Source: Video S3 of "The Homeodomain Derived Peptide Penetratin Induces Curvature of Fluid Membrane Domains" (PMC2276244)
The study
The authors add Penetratin, a basic cell-penetrating peptide derived from the Antennapedia homeodomain, to artificial lipid membranes and test how lipid composition and physical state (liquid ordered, "raft-like", or liquid disordered) affect the interaction. There are no cells.

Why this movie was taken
It is the liquid-ordered (rigid) membrane case with added negative charge. The giant unilamellar vesicles (GUV) are sphingomyelin/cholesterol/phosphatidylglycerol (4/5/1 by moles), made by electroformation on platinum electrodes; GUV in the study are 10 to 100 µm across. In the general protocol, 2.5 µl of 50 µM Penetratin is added close to the electrodes in 2 ml of buffer, normally at 25°C. Single greyscale panel, apparently phase contrast with unlabelled peptide (inferred from the image and methods), so no colour or marker reports the peptide. Frame interval, time of peptide addition relative to the first frame, and scale are not given; there is no clock or scale bar.

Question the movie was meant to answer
Does Penetratin change the surface or shape of a GUV with this rigid, partly charged membrane, and if so, how and where?

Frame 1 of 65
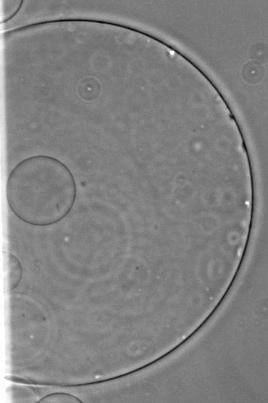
The giant vesicle is a sealed, cell-free bilayer shell, tethered near what is probably the platinum electrode and enclosing buffer. Sphingomyelin and cholesterol pack into a liquid-ordered sheet that still flows laterally but resists bending, while about one lipid in ten, phosphatidylglycerol, adds negative charge. Nothing here can hydrolyse ATP or assemble a coat, so any remodelling must come from physical forces: peptide binding, area differences between leaflets, tension or osmosis.

Penetratin is a short peptide rich in arginine and lysine, so it should be drawn to the charged outer leaflet. The test is whether that binding can bend so stiff a membrane, and if so whether it makes buds, inward tubes, aggregates or breaks.

At present the large vesicle looks intact and fairly taut: its contour is a smooth arc with no visible undulations. A smaller round vesicle projects within it, either enclosed or lying above or below. The membrane is not featureless, however. Small bright and dark bodies sit along its inner side, mostly on the face away from the electrode. They could be lipid debris or small vesicles left by electroformation, or early peptide-induced structures. Because the peptide is unlabelled and its addition time unknown, this frame is a reference, not a proven untreated state.

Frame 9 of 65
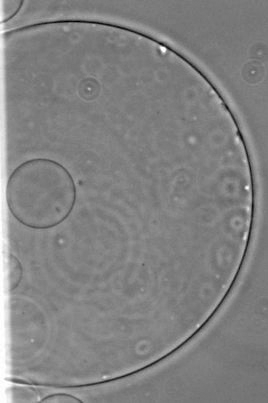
The vesicle's membrane is circulating while its shape holds. The bodies along its inner edge all slide the same way around the rim at a steady pace, keeping their order. They travel farther on the free side than near the electrode, which fits a sheared fluid sheet better than a rigidly turning shell. This supports the earlier point that a liquid-ordered bilayer still flows laterally, and suggests the bodies are attached to the membrane or dragged just beneath it. The driver is probably external flow, from convection or the injection, with the electrode holding the vesicle in place. A tension gradient from uneven peptide binding is possible but untested.

The smaller vesicle and several inner bodies drift in the same sense, so the enclosed or adjacent fluid probably moves too. The outer contour stays smooth and sealed, and I see no clear new bud or tube. The largest rim body looks slightly bulkier, but turning or refocusing could explain that. No peptide-induced remodelling is evident yet.

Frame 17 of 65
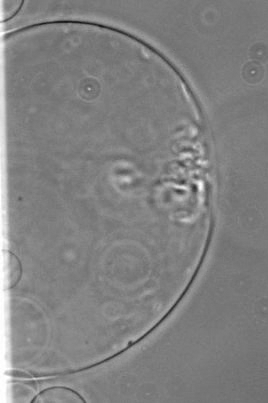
The vesicle has begun folding surface inward, and the change starts abruptly: its wall and pole hold still until frame 9, then at frame 10 a small projection appears on the free face, away from the electrode, and the wall starts to retreat. The projection grows into a tangle of blurred, elongated strands and rounded compartments, with one cluster reaching well inside. By now the pole has lost about a sixth of its depth, although most of the contour stays smooth and appears closed. The rim bodies change course at the same moment: those on the electrode-bound flank turn back, so both flanks now carry bodies toward the free pole. Lipid is therefore probably flowing into the new fold.

Penetratin, concentrated where it probably arrives first, may neutralise phosphatidylglycerol and crowd outer-leaflet lipids together, favouring curvature toward the lumen; this was proposed for the inward tubes it makes in fluid PC/PG vesicles [PMC1790702]. Because this sheet is stiff, it probably buckles in coarse folds instead, but defocus hides their form.

If the shrinkage is three-dimensional, contents must have escaped, perhaps through transient pores; no opening is visible. The smaller round vesicle leaves focus and fades without first shrinking or crumpling.

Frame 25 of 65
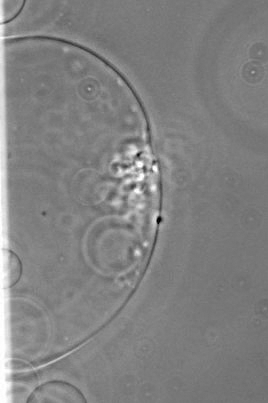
The vesicle keeps drawing surface inward, and its free face has retreated steadily by about a quarter of its visible depth. Its span along the electrode shrinks much less, so it is also flattening. Small vesicles touching the electrode keep their size, which argues against a drift or focus artefact.

Bodies on the two flanks of the rim keep travelling toward the free pole from opposite sides, as they have since the folding began, so the fluid bilayer is probably still flowing into the folding site. The tangle has tightened from loops and strands into a denser, granular mass. Compact bodies ride along the lower rim into its edge, turning from bright to dark as focus shifts, so neither their growth nor any merger can be judged. Peptide bridging charged membranes could compact the folds this way, though I cannot identify their contents.

A faint round compartment now stands out on the luminal side of the mass, and faint rings appear just outside the pole in the last frame. They may be the first material beyond the wall, but lie too far out of focus to identify.

The remaining contour looks smooth and closed. Enclosed fluid has probably leaked out, through pores too small or brief to see, unless the vesicle bulges out of the focal plane.

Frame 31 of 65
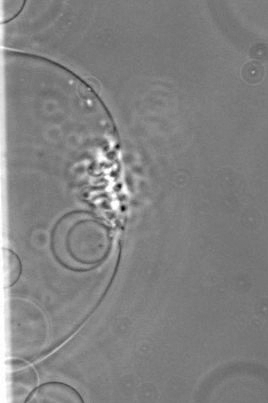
The vesicle keeps converting smooth wall into condensed membrane at its free pole. That pole retreats by almost another quarter of its depth, while the span along the electrode shortens far less. Midway, the rim kinks inward beside the tangle; by now the pole is a dense, high-contrast mass of short folds and granules that interrupts the once-continuous contour. Stiff liquid-ordered membrane probably buckles there and is held together by peptide bridging anionic sheets, with surrounding lipid flowing in.

A round compartment moves away from the luminal face of the mass, drifts ahead of the retreating wall and is then lost between one frame and the next. It may be a fold that pinched off as a free vesicle, or a vesicle passing through focus; its loss could be bursting or defocus. Outside the wall, a small ringed compartment shows beside the pole (frames 29 and 30) and a blurred cluster lies off the upper flank, so some membrane probably now sits beyond the wall, folded outward or expelled.

The nested vesicle moves inward with the wall and now abuts the mass. It fits wholly inside the contour, in focus together with the wall, so it is probably enclosed. Neither shell shrinks or crumples, perhaps because the outer bilayer shields it from peptide. The loss of a clear rim line fits local leakage, but no open hole is visible.

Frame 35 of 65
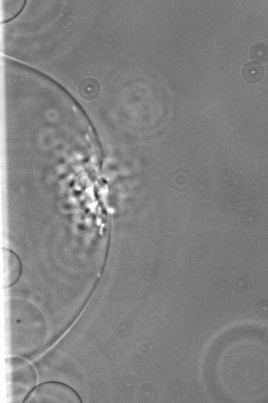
The vesicle keeps feeding smooth wall into the condensed cap, and its free pole loses roughly another eighth of its depth at a fairly steady pace. Small vesicles at the electrode hold their places, so the membrane is withdrawing rather than the view drifting. Bright bodies on the upper flank slide toward the cap, again consistent with lipid flowing into it. The cap stays much the same size, so incoming membrane is probably packed more tightly or folded out of focus.

The two flanks no longer meet in one arc: the upper rim kinks inward and ends at a dark crease within the mass, as expected if a stiff sheet buckles. A rounded compartment briefly stands out beside it, perhaps a fold or a small vesicle. The blurred cluster off the upper flank moves inward with the wall, so it may be tethered to it.

The nested vesicle fades into broad diffraction rings while the wall and the electrode vesicles stay sharp, so it has probably been pushed out of the focal plane as the lumen shrinks; nothing shows it bursting. The clean flanks still favour slow leakage over rupture.

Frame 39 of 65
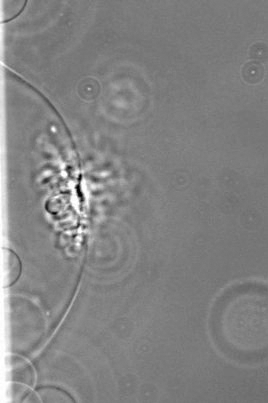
The vesicle keeps withdrawing smooth wall into its free pole, which steadily loses about another fifth of its depth while its span along the electrode shortens only slightly. The condensed membrane now resolves as rounded compartments and elongated loops crowded along the luminal side of the wall. One loop appears to taper back toward the wall, suggesting a fold still connected to it. Such coarse folds fit a stiff liquid-ordered bilayer better than fine tubes do, though part of the new clarity comes from refocusing.

The main event is that the nested vesicle changes sides. Its rings, inside the contour in frame 35, straddle the wall at the lower end of the cap in frame 36 and lie almost wholly outside by frame 37, moving outward while the wall moves in. It was in focus inside the contour shortly before, so it was probably expelled through an opening hidden by the cap or out of focus; slipping over or under the shell is the alternative. An opening wide enough to pass it would also let fluid out, so leakage need not be only through small pores.

The retreat keeps its pace through this step, and dark patches at the base of the folds line up into a dense seam that again joins the two flanks, so any opening was brief or local. Peptide bridging of charged sheets probably holds the seam together. Blurred stripes outside it persist, strengthening the case for some outward folding.

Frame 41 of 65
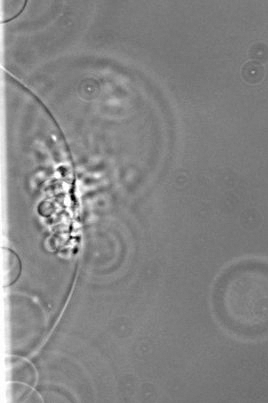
The vesicle keeps shortening at its free pole, by roughly another tenth of its depth, while its clean flanks stay smooth and their attachment along the electrode barely shifts. The inner compartments and the blurred stripes outside the seam both retreat with the wall, so both are probably attached to it rather than loose debris. That strengthens the case for outward as well as inward folding, although the stripes remain out of focus.

The cap is gaining structure toward its lower end: dark patches extend the seam there, and a second rounded compartment becomes distinct beside the first, whose size holds. Stable rounded pockets fit a stiff bilayer that encloses fluid as it folds, though refocusing may reveal some of them. A bright body on the upper flank slides toward the cap, consistent with continued lipid inflow.

A large, out-of-focus vesicle appears beyond the upper cap within a single frame, already at full size, and then only creeps along the electrode. So abrupt an arrival does not fit ordinary drift. It may have been expelled like the nested vesicle, from a part of the lumen out of focus, or swept in from above or below. The wall shows no sudden step as it appears, so neither origin is proven.

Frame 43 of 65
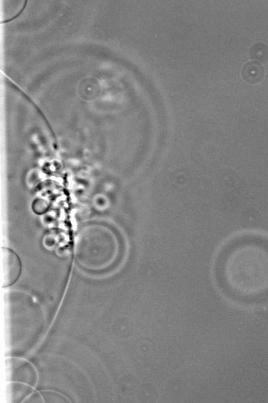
The vesicle goes on turning smooth wall into condensed membrane: its free pole loses roughly another eighth of its depth while both clean flanks still run smoothly to the electrode. The dark seam now runs almost the full length of the cap, and a new dark spot marks the end of the upper flank. Between them the rim is faint, probably where the next stretch is starting to fold rather than a proven opening. Luminal compartments sharpen into round profiles, and the clearest keeps its size as it moves inward with the wall, as expected of sealed, fluid-filled pockets.

Outside, the blurred stripes retreat with the wall, but a small round body sharpens almost in place, so it is probably a separate vesicle or only loosely tethered.

The larger ringed vesicle returns to focus, intact and smooth, beside the seam. This weakens my earlier suggestion that the outer bilayer shielded it, and suggests that local peptide dose, tension or composition determines which membrane folds.

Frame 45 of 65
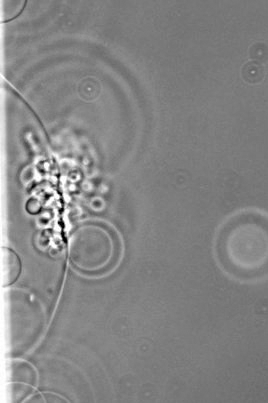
The vesicle now carries folded membrane on both sides of its wall, while its free pole loses roughly another tenth of its depth. Outside the seam, the earlier blur resolves into a small ringed compartment and a string of round bodies. Probably the stiff bilayer buckles both ways, or peptide bridges ejected fragments to its surface; refocusing supplies some of the clarity.

The dark spot ending the upper flank slides into the cap, and the faint gap closes until flank and seam form one line. That fits wall being fed into the fold, and weakens the case for a lasting opening there. The clearest luminal compartment retreats with the wall at unchanged size, so it is probably still sealed.

The small outer body and the larger ringed vesicle now follow the wall, though slightly less far, so both are probably tethered or adhering. The blurred cluster that has hung off the upper flank since before frame 31, following the wall inward, now travels quickly onto the upper cap, much faster than the wall itself. It may be reeled in by a tether or captured by the sticky, peptide-bearing folds; drifting material that happens to settle there is less likely.

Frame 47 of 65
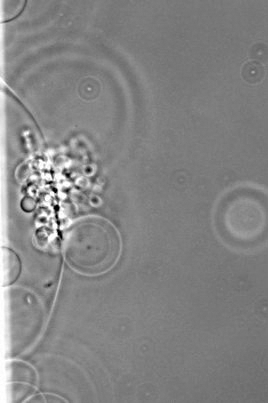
The vesicle keeps turning smooth wall into condensed membrane, and its free pole loses a little under another tenth of its depth while both clean flanks stay smooth. The cap is now nearly as bulky outside the wall as inside. Outside, the haze resolves into ringed compartments and an elongated loop; inside, a short beaded rod lies by the upper flank, perhaps a fold constricting into a row of pockets. Rounded compartments on both faces suggest that membrane is buckling and closing around fluid rather than simply collapsing into sheets, though refocusing explains part of the new detail.

The clearest luminal compartment again moves with the wall at unchanged size. The small outer ring lags well behind, so its tether is probably loose. The upper seam breaks into separate dark spots, which focus or further crumpling could explain; no gap opens.

The cluster that moved onto the upper cap stays there and contains the elongated loop, so it is probably attached; its arrival explains part of the added bulk outside.

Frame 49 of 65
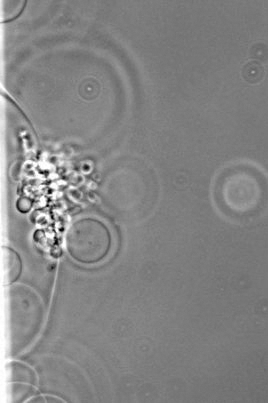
The vesicle is still feeding wall into the condensed cap, now plainly from its lower side: a small dark body near that flank moves to the cap's edge, quickly then more slowly, as expected if it rides inflowing lipid. Where this flank joins the seam, a small round compartment appears and persists. It may be a new pocket closing around fluid, though refocusing could have revealed it. The free pole loses somewhat under another tenth of its depth, and both flanks stay smooth.

The clearest luminal compartment again follows the wall at unchanged size, while an elongated ring sharpens outside, strengthening the case for coarse, fluid-filled folds on both faces. The dark seam shows as scattered spots in these frames, either because folds overlap it or because focus has left it.

The larger vesicle beside the seam also follows the wall. It has two shells: the outer one blurs while the inner sharpens as a dark ring, a focus shift rather than shrinkage, and neither shell folds. A faint out-of-focus ring also appears beyond the outer folds in frame 49, at full size within one frame. It could be another vesicle released from the folded mass or one arriving from out of focus.

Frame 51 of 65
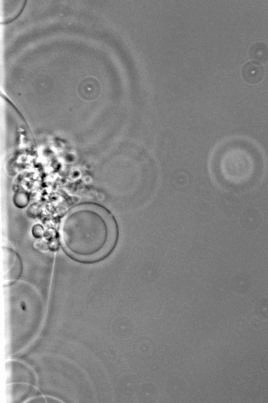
The vesicle goes on feeding wall into the cap, and its free pole loses roughly another tenth of its depth while both flanks stay smooth and anchored at the electrode. Little lumen remains, and the largest inner compartment, unchanged in size, is being carried close to the electrode. Partway through, the dark seam briefly becomes almost continuous from flank to flank before breaking into spots again as focus shifts, so the wall probably survives edge-on between the inner and outer folds.

At the lower edge, round pockets stand out more clearly, and the small dark body is lost from view there, either incorporated or defocused. Outside, a narrow strand seems to end in a small ring, perhaps a tethered compartment.

The neighbouring vesicle's two shells are now both sharp. They match in size the nested vesicle that lay inside the contour before frame 36, which strengthens the case that it is the same body, moved across the wall. Neither shell folds, even where the outer one borders the cap, so nearness alone does not make a membrane crumple; tension, composition or peptide dose may differ.

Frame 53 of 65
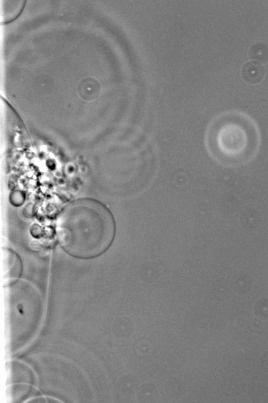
The vesicle keeps losing smooth wall to the folded cap: its free pole retreats about another tenth of its remaining depth, and both flanks still run smoothly to the electrode. The largest luminal compartment now lies almost against the electrode at unchanged size and still round, so it is probably sealed and is being carried, not consumed.

Round bodies on the outer face also retreat with the wall and shift slightly along it. Unattached vesicles in the buffer drift the same way, one of them much farther, so external flow probably tugs on the outer folds while attachment restrains them. The narrow strand and its end ring fade from view; withdrawal or defocus could explain this, so its tether remains unproven. The pockets at the lower edge also blur.

The neighbouring nested vesicle follows the wall with its outer shell smooth and unchanged in size. Its inner outline blurs gradually, more likely leaving focus than dissolving. Folding still remains confined to the large vesicle.

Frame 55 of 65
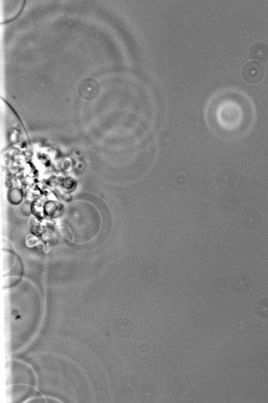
The vesicle is still giving up wall to the cap, but the retreat is now visible mainly where the lower flank joins it. That flank moves about another tenth of its depth toward the electrode and straightens to run almost parallel to it. The largest luminal compartment, with little room left, inches inward and stays round and the same size, so it is probably still sealed.

The cap resolves into more distinct units: a pair of overlapping round compartments at mid-seam, small looped pockets at the lower end and rounded bodies outside. Most of these sharpen together in one abrupt step, as the neighbouring vesicle's outline also changes, so refocusing probably reveals folds that already existed. Their rounded forms still favour closed, fluid-filled pockets over flat aggregates.

The neighbour's inner outline returns sharply while its outer one blurs, as expected of nested shells lying at different depths; its earlier fading was not dissolution. Neither shell visibly folds. Buffer vesicles still drift along the electrode while the cap stays anchored.

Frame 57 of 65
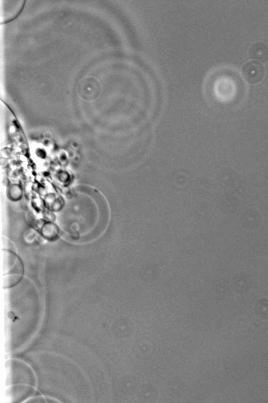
The vesicle's cap is still creeping toward the electrode, losing a little under a tenth of its remaining depth, but its larger movement is now sideways along the electrode toward the upper flank. Seam, luminal compartment and outer bodies shift in that direction together, while free vesicles drift the same way several times farther. External flow is therefore probably dragging a cap that the anchored flanks restrain. Its parts keep nearly the same spacing, suggesting a mechanically connected mass, perhaps held by peptide bridging.

The upper flank stays smooth and runs straight into the beaded seam, strengthening the case that one wall survives between inner and outer folds. At the lower end, a round compartment sharpens at little-changed size, so it is probably an existing sealed pocket. The lower flank fades in the same interval, most likely by defocus, so loss of wall there cannot be judged.

The neighbour's two shells remain smooth. Small round bodies now show over its outline on the side toward the cap, probably through refocusing; they may belong to the cap, lying above or below the neighbour, rather than to its interior.

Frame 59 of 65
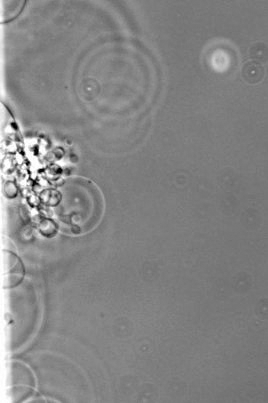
The vesicle keeps folding its last clean wall into the cap. The mid-cap wall and the largest luminal compartment both move closer to the electrode, and that compartment, still round and unchanged in size, now almost touches it. The upper flank stays smooth but shortens from both ends: its edge at the electrode slips slightly toward the cap while the cap shifts toward it. Wall may therefore be peeling from its attachment as well as feeding into the seam.

External flow probably drives the sideways shift, since a free vesicle again travels much farther in that direction. The outer bodies now resolve into separate ringed compartments, probably through refocusing, which favours clustered closed pockets over solid aggregate.

The small bodies over the neighbour's outline now show a curved strand toward the cap and move more like the cap's lower pocket than the neighbour's shell, so they are probably a tethered part of the cap. The neighbour's shells stay smooth.

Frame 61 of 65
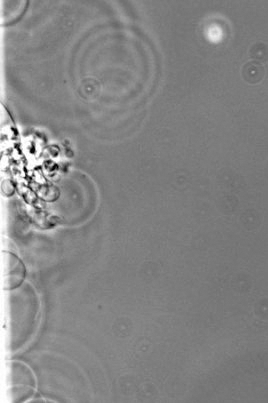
The vesicle is still reeling its upper flank into the cap. A dark body on that flank slides steadily toward the cap and into its edge, although the cap and the free vesicles drift the opposite way, so lipid inflow explains it better than external flow. The largest luminal compartment, still round and much the same size, now appears to reach the electrode's edge, so almost no clean lumen remains there.

The cap's lower end changes most. The curved strand with small rings first draws up into a compact pair beside the large round pocket. Then both the pair and the pocket vanish as distinct bodies, leaving a flattened, crumpled mass with a dark crescent. Pockets just above remain sharp and the neighbour keeps its size and smooth outline, so a whole-field focus shift is unlikely. The pocket may have burst or collapsed, perhaps as peptide-bridged folds compacted, but tumbling out of focus could look the same. The strand's withdrawal supports my view that it belonged to the cap.

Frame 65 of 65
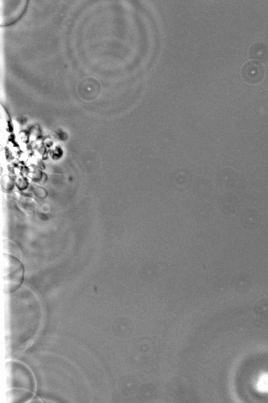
The vesicle has nearly exhausted its smooth wall. The short remaining upper flank slides toward the electrode, shortens and runs into a dark beaded seam, losing roughly half its remaining depth. The cap follows as a tight cluster of rounded compartments, with no sudden collapse. The largest luminal compartment stays round as it blurs into the electrode's edge.

A teardrop-shaped loop at the lower side narrows toward the cap, as expected if a stiff fold keeps a neck to its parent membrane. An outer body becomes dark and compact, through denser packing or refocusing. The neighbour's outline fades gradually without folding, probably defocusing.

At the lower end a ringed body with a dark, overlapping partner reappears. It is smaller than the round pocket lost earlier and matches the compact pair that lay beside it, so the pair probably only tumbled. The pocket itself is not seen again, and may have burst, been folded in or left focus.

Overall, this rigid, partly charged membrane folds progressively, starting from its free pole, until folds and compartments lie on both faces. Peptide binding and bridging remain the probable cause, but without visible peptide or an untreated control, the movie cannot prove it; nearby vesicles stay smooth.

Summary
The cell-free vesicle turns its smooth, stiff bilayer into a folded mass while losing enclosed volume. It begins as a taut, smooth-walled shell at the electrode (frame 1), with rim bodies circulating one way, showing a fluid membrane (frames 1–9). Folding starts abruptly at the free pole in frame 10: the wall begins to retreat and rim bodies on both flanks turn toward the pole, so lipid probably flows into the fold. The pole has retreated about 60% by frame 35, 75% by frame 45 and over 80% by frame 55, while the remaining flanks stay smooth. The mass resolves into rounded compartments and loops on both sides of a surviving wall (frames 45–55). By frame 65 only a short smooth stretch and a compact cluster are visible.

A nested vesicle that fits inside the contour in frame 31 lies outside it by frame 37, with shells of the same size when next in focus. It was probably expelled through a brief, unseen opening, though slipping over or under the shell is possible.

Penetratin probably binds phosphatidylglycerol, bends the sheet and bridges folds. Leakage, through small pores or larger brief openings, probably lets the lumen shrink.

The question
The movie answers it partly. The surface and shape of this rigid, partly charged vesicle change greatly: membrane condenses at the free pole, first inward (frames 10–24), with blurred material outside from frame 25 and clear compartments on both faces later (frames 45–65). They are coarse folds and rounded compartments. The study's fluid, disordered vesicles instead show long, thin inner tubes lined by labelled peptide. The vesicle shrinks steadily, with no sudden collapse seen.

Whether Penetratin causes this is less clear. The peptide is invisible, its addition time is unknown, no untreated control is shown, and nearby vesicles stay smooth. Electroformed charged vesicles can also form inward buds and tubes without peptide [PMC6081385]. Focus hides how many folds connect to the wall, and some outer compartments may be expelled rather than folded outward. Frames 1, 10, 35–37, 45 and 65 show the change best.

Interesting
1. Neighbouring vesicles stay smooth, even the two-shelled one touching the cap (frames 43–59), which was probably inside earlier. Its composition, tension, charge or peptide dose may differ. I am confident of the difference, not its cause. Test: labelled peptide and lipid, with tension set by micropipette.

2. The lumen shrinks gradually while the flanks stay smooth (frames 10–55). In fluid PC/PG membranes Penetratin kept vesicles intact and released little dye [PMC1790702], so this shrinkage is unusual; melittin on charged vesicles gives a similar shrinkage into dense lipid [PMC3705284]. Whole vesicles appear outside within single frames (36, 40, 49), hinting at brief larger openings. I am confident of the shrinkage, less of the openings. Test: enclose dyes of several sizes and track internal vesicles in three dimensions.

3. Folding stays in one cap, and rim bodies move into it from the flanks (frames 10–61). A first fold may recruit more membrane through peptide bridging, or local delivery may fix the site. I am moderately confident of the inflow and unsure of the trigger. Test: track bleached lipid spots, inject peptide from different sides, and raise salt to weaken charge binding.

